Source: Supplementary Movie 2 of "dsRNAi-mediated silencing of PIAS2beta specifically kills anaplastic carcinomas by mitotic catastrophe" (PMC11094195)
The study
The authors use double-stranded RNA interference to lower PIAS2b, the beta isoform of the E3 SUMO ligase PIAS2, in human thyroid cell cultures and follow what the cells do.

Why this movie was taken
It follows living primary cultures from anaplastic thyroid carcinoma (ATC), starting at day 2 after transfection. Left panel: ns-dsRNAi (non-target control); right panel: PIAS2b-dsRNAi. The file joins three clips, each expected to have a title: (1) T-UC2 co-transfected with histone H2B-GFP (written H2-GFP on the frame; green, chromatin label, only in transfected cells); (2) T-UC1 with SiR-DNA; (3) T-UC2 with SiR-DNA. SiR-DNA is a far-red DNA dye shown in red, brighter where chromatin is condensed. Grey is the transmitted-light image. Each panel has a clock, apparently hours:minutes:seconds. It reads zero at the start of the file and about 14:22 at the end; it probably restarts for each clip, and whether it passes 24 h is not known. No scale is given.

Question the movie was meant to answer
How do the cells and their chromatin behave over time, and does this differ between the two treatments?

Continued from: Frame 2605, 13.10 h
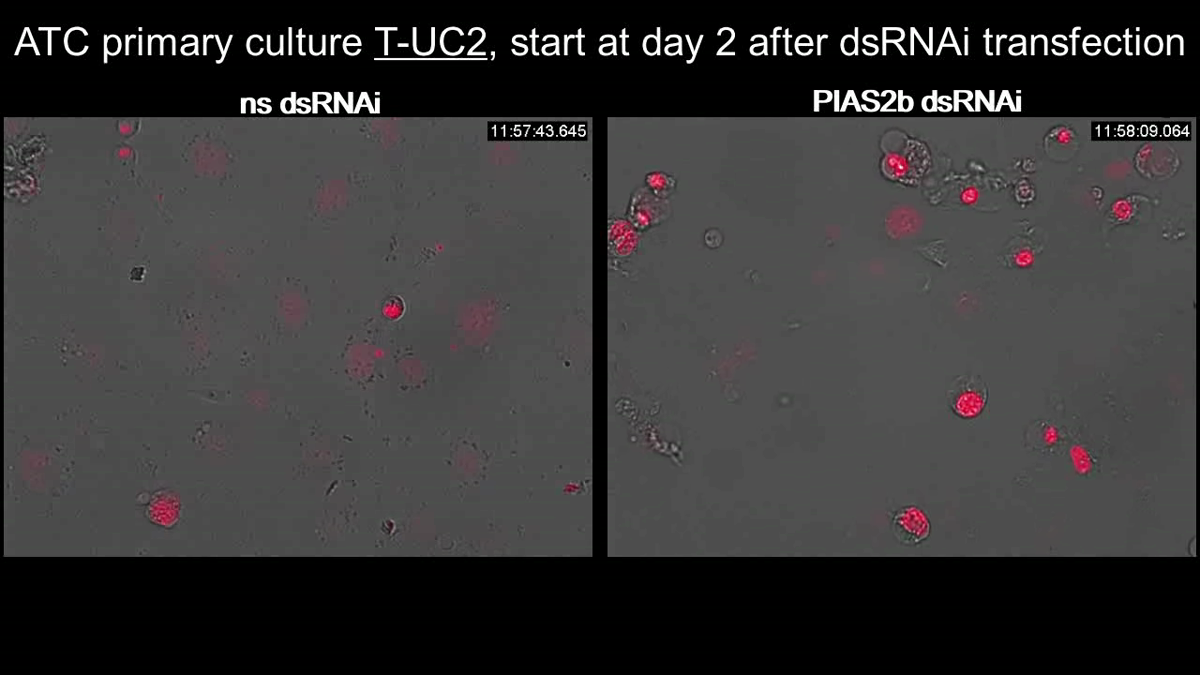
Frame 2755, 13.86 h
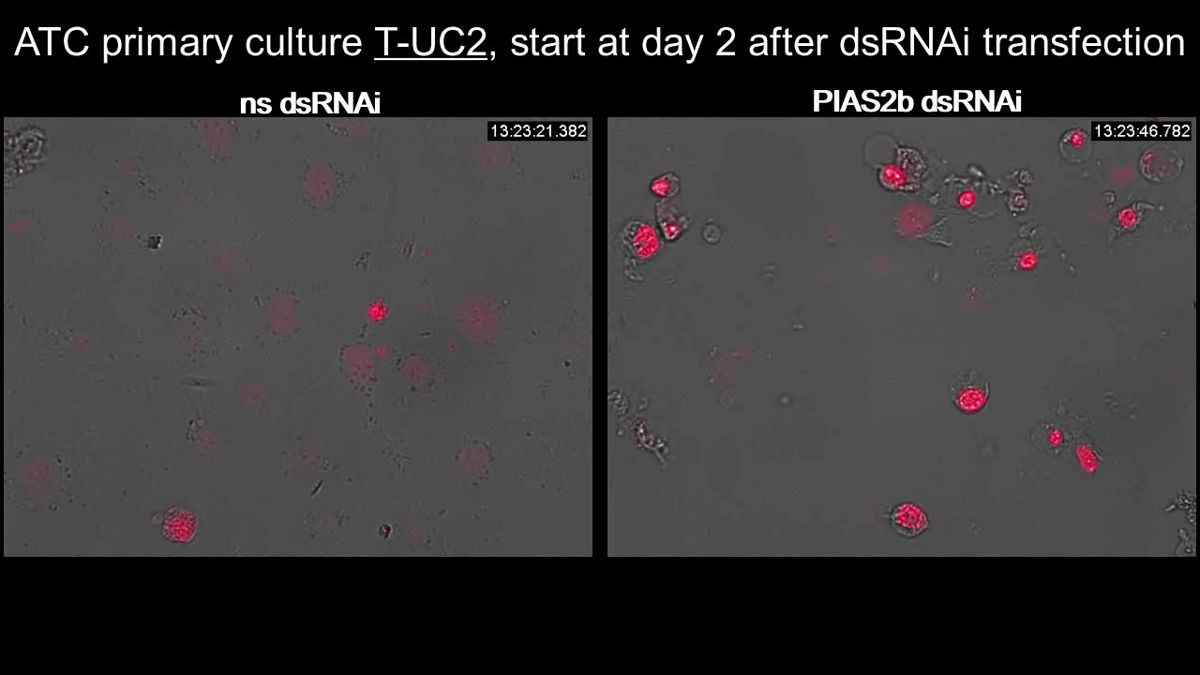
The dying control T-UC2 cell takes a second abrupt step. After retracting, it stays a smooth round body with a clear cytoplasmic rim until 12 h 26 min. By 12 h 38 min the rim is gone, leaving a small, rough, chromatin-rich remnant that then persists, suggesting membrane rupture (secondary necrosis) after pyknosis, although focus or further shrinkage could contribute. The recently divided control daughters lose their compact bright chromatin by about 12 h 38 min, consistent with decondensation into interphase, although they sit at the field edge and may partly drift out. The coarse-chromatin control cell still doesn't divide.

In the PIAS2b-dsRNAi culture, the edge cell holds its coarse chromatin to one side of granular cytoplasm for nearly 90 minutes without forming a plate. That is longer than the half hour a control cell took to align, so normal prophase is unlikely, but a stalled early mitosis and a dying nucleus would look alike here. Its granular neighbour contracts around a small, intense chromatin spot, favouring apoptosis-like death. In the debris clump, the bubble expands and pales, probably as water enters through failing ion control. The other condensed nuclei barely change, while a few diffuse nuclei survive.

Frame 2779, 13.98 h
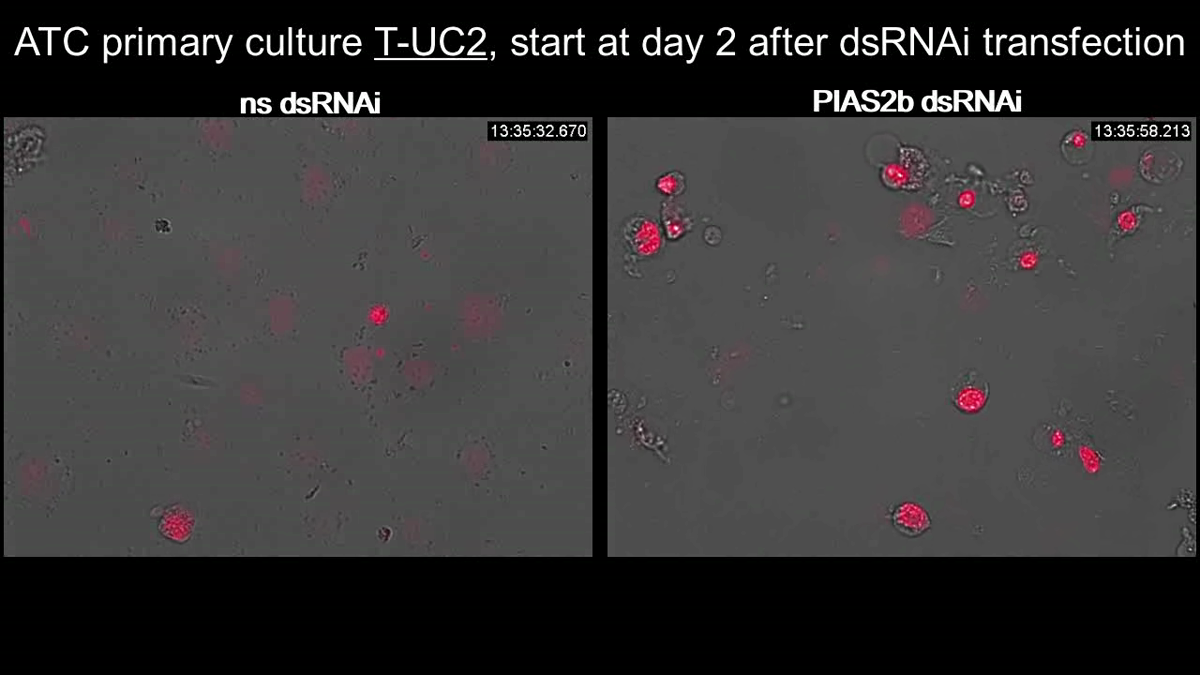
Neither culture visibly changes fate over these 12 minutes. In the PIAS2b-dsRNAi field, condensed nuclei stay beside ballooned or granular cytoplasm, and the pale bubble in the debris clump persists without bursting. Rapid collapse followed by lasting remains suggests that these cells have largely finished their active death steps and that little is clearing the corpses. No chromosomes align, although 12 minutes alone cannot exclude mitotic arrest. A few diffuse nuclei show that loss is still incomplete.

In controls, most cells keep broad interphase nuclei with granules around them. The collapsed control cell remains a small, rough, chromatin-rich remnant, which supports completed death, while the DNA-bearing speck stays beside its neighbour's intact nucleus. The coarse-chromatin edge cell still doesn't divide; a granular bump on its margin is clearer now and may be a bleb, which would favour slow death, but focus could also explain it.

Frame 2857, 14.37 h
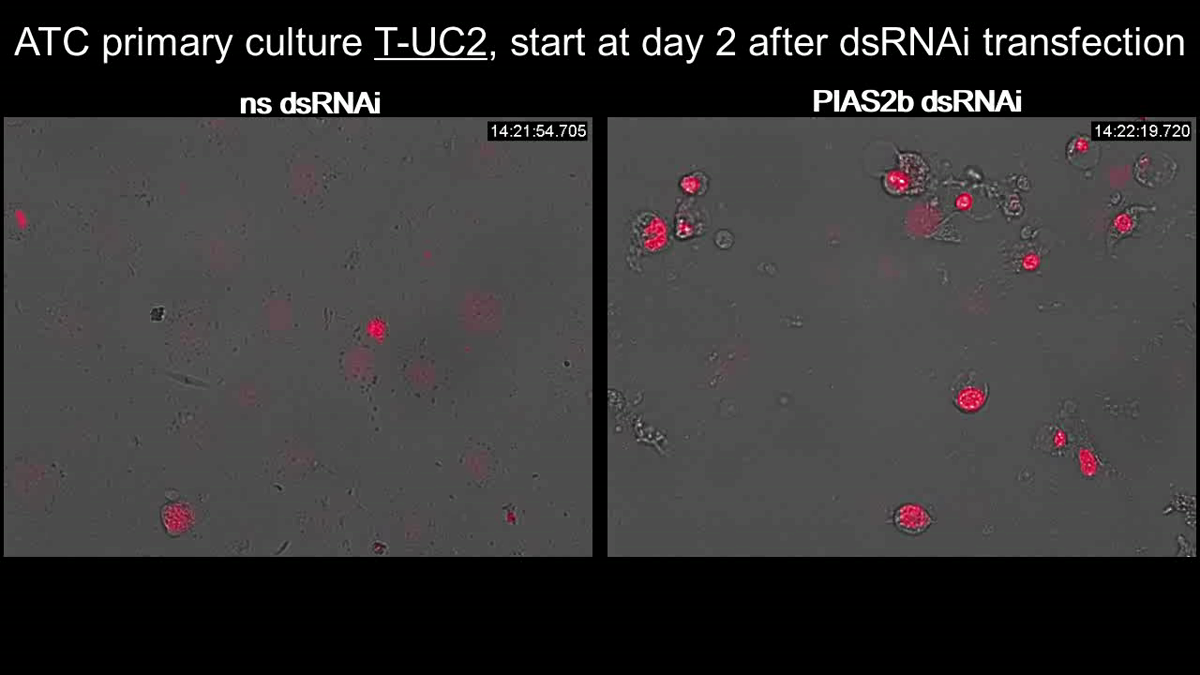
A control T-UC2 cell at the field edge probably reaches metaphase as the clip ends, while the PIAS2b-dsRNAi cells stay in their collapsed state. The control cell's chromatin, hazy at 13 h 35 min, is a compact, bright bar by 13 h 52 min and remains so at 14 h 22 min. Half an hour without anaphase could reflect unfinished spindle attachment, and pyknosis isn't excluded. The dead clump leaves the control field, and a small chromatin-bearing body drifts in, probably dead-cell debris. The coarse-chromatin control cell still doesn't divide.

Over the same 46 minutes, knockdown nuclei remain condensed, the pale bubble doesn't burst, and no plate forms. The lowest rounded cell becomes more lens-shaped, perhaps by rolling or weak contraction. A few diffuse nuclei persist.

Across both cultures, control cells keep dividing, sometimes abnormally, while many PIAS2b-dsRNAi cells round, condense and die; the one knockdown division seen was already ending when the T-UC1 clip began. This suggests that these ATC cells need PIAS2b, but the images cannot say whether they fail in interphase or in early mitosis, and rescue, caspase and membrane-integrity tests would be needed to establish specificity and death type.

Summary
Dividing anaplastic thyroid carcinoma cells must condense, align and separate their chromosomes, steps in which SUMOylation participates in other systems (PMC2265688). Times are clip clocks. In the first T-UC2 clip, the PIAS2b-dsRNAi field was already sparse at day 2, and its large H2B-GFP cell contracted by 1 h 20 min, then ballooned and lost soluble histone by 5 h 40 min; a control H2B-GFP cell divided by 1 h 40 min. In T-UC1, both cultures began mostly spread, and one knockdown cell was finishing division at time zero. From about 1 h 20 min to 13 h 40 min, countable knockdown nuclei fell from about 26 to 10 as cells rounded, clumped with coarse chromatin or crawled out of view, while controls stayed near 47. In the second T-UC2 clip, paired knockdown cells rounded together at 4 h 24 to 4 h 47 min without later dividing; others shrank their chromatin into dense masses, some beside ballooned cytoplasm, clearest from 8 h to 9 h 45 min. A control cell formed a metaphase plate by 7 h 16 min and entered anaphase by 7 h 47 min; another did so at 11 h 52 min. Some control cells also died or divided abnormally.

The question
The movie answers partly. The treatments differ: PIAS2b-dsRNAi cells become sparse, rounded and condensed, with no mitosis seen to start and finish, whereas controls mostly persist and some divide (labels 1.33, 3.47, 5.28, 10.75, 12.56, 13.10 and 14.37 h). The one knockdown division, already in telophase as T-UC1 begins (1.66 to 3.47 h), shows that the block is not absolute. What stops the other cells is unresolved: rounded cells with coarse chromatin in a smooth nuclear outline (9.33 to 14.37 h) fit arrest at prophase followed by death, or death from interphase, and never dividing doesn't separate these. Mitotic catastrophe, which the authors' companion movie names for the ATC line CAL-62, is consistent with this but not proved here. In the same companion movie, B-CPAP cells given PIAS2b-dsRNAi stay crowded and form mitotic figures, which argues against toxicity of the dsRNA to all cells. Few fields, prior cell loss, dye stress and no rescue still limit specificity.

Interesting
1. Paired knockdown cells, probably a binucleate cell that pulled itself in two, rounded almost together and then kept coarse chromatin for over nine hours; a control cell went from irregular condensation to a plate in about half an hour. This could be a shared prophase-like block, or stalled dying nuclei. The synchrony is fairly sure, the cause uncertain. Phospho-histone H3, lamin and cyclin B1 imaging, with caspase reporters, would separate them.

2. Control cells divided abnormally: a Y-shaped plate split into three clear masses (T-UC2, about 9 h to 9 h 37 min), and a T-UC1 giant split into lobes and fused back into a multilobed cell. Extra centrosomes or aneuploidy could make ATC cells especially dependent on mitotic regulators, but dye stress is possible, because illuminated SiR-DNA impairs chromosome separation in other lines (PMC10509460). The tripolar split is sure, its cause is not. Centrosome and spindle staining, plus dye-free imaging, would test this.

3. Several knockdown cells ballooned around or beside dense chromatin, and their remains persisted for hours. This suggests lytic death, perhaps secondary to apoptosis, with little corpse clearance. Ballooning is clear, the mechanism is not. Propidium iodide with annexin V, caspase inhibition and gasdermin E cleavage would test it.

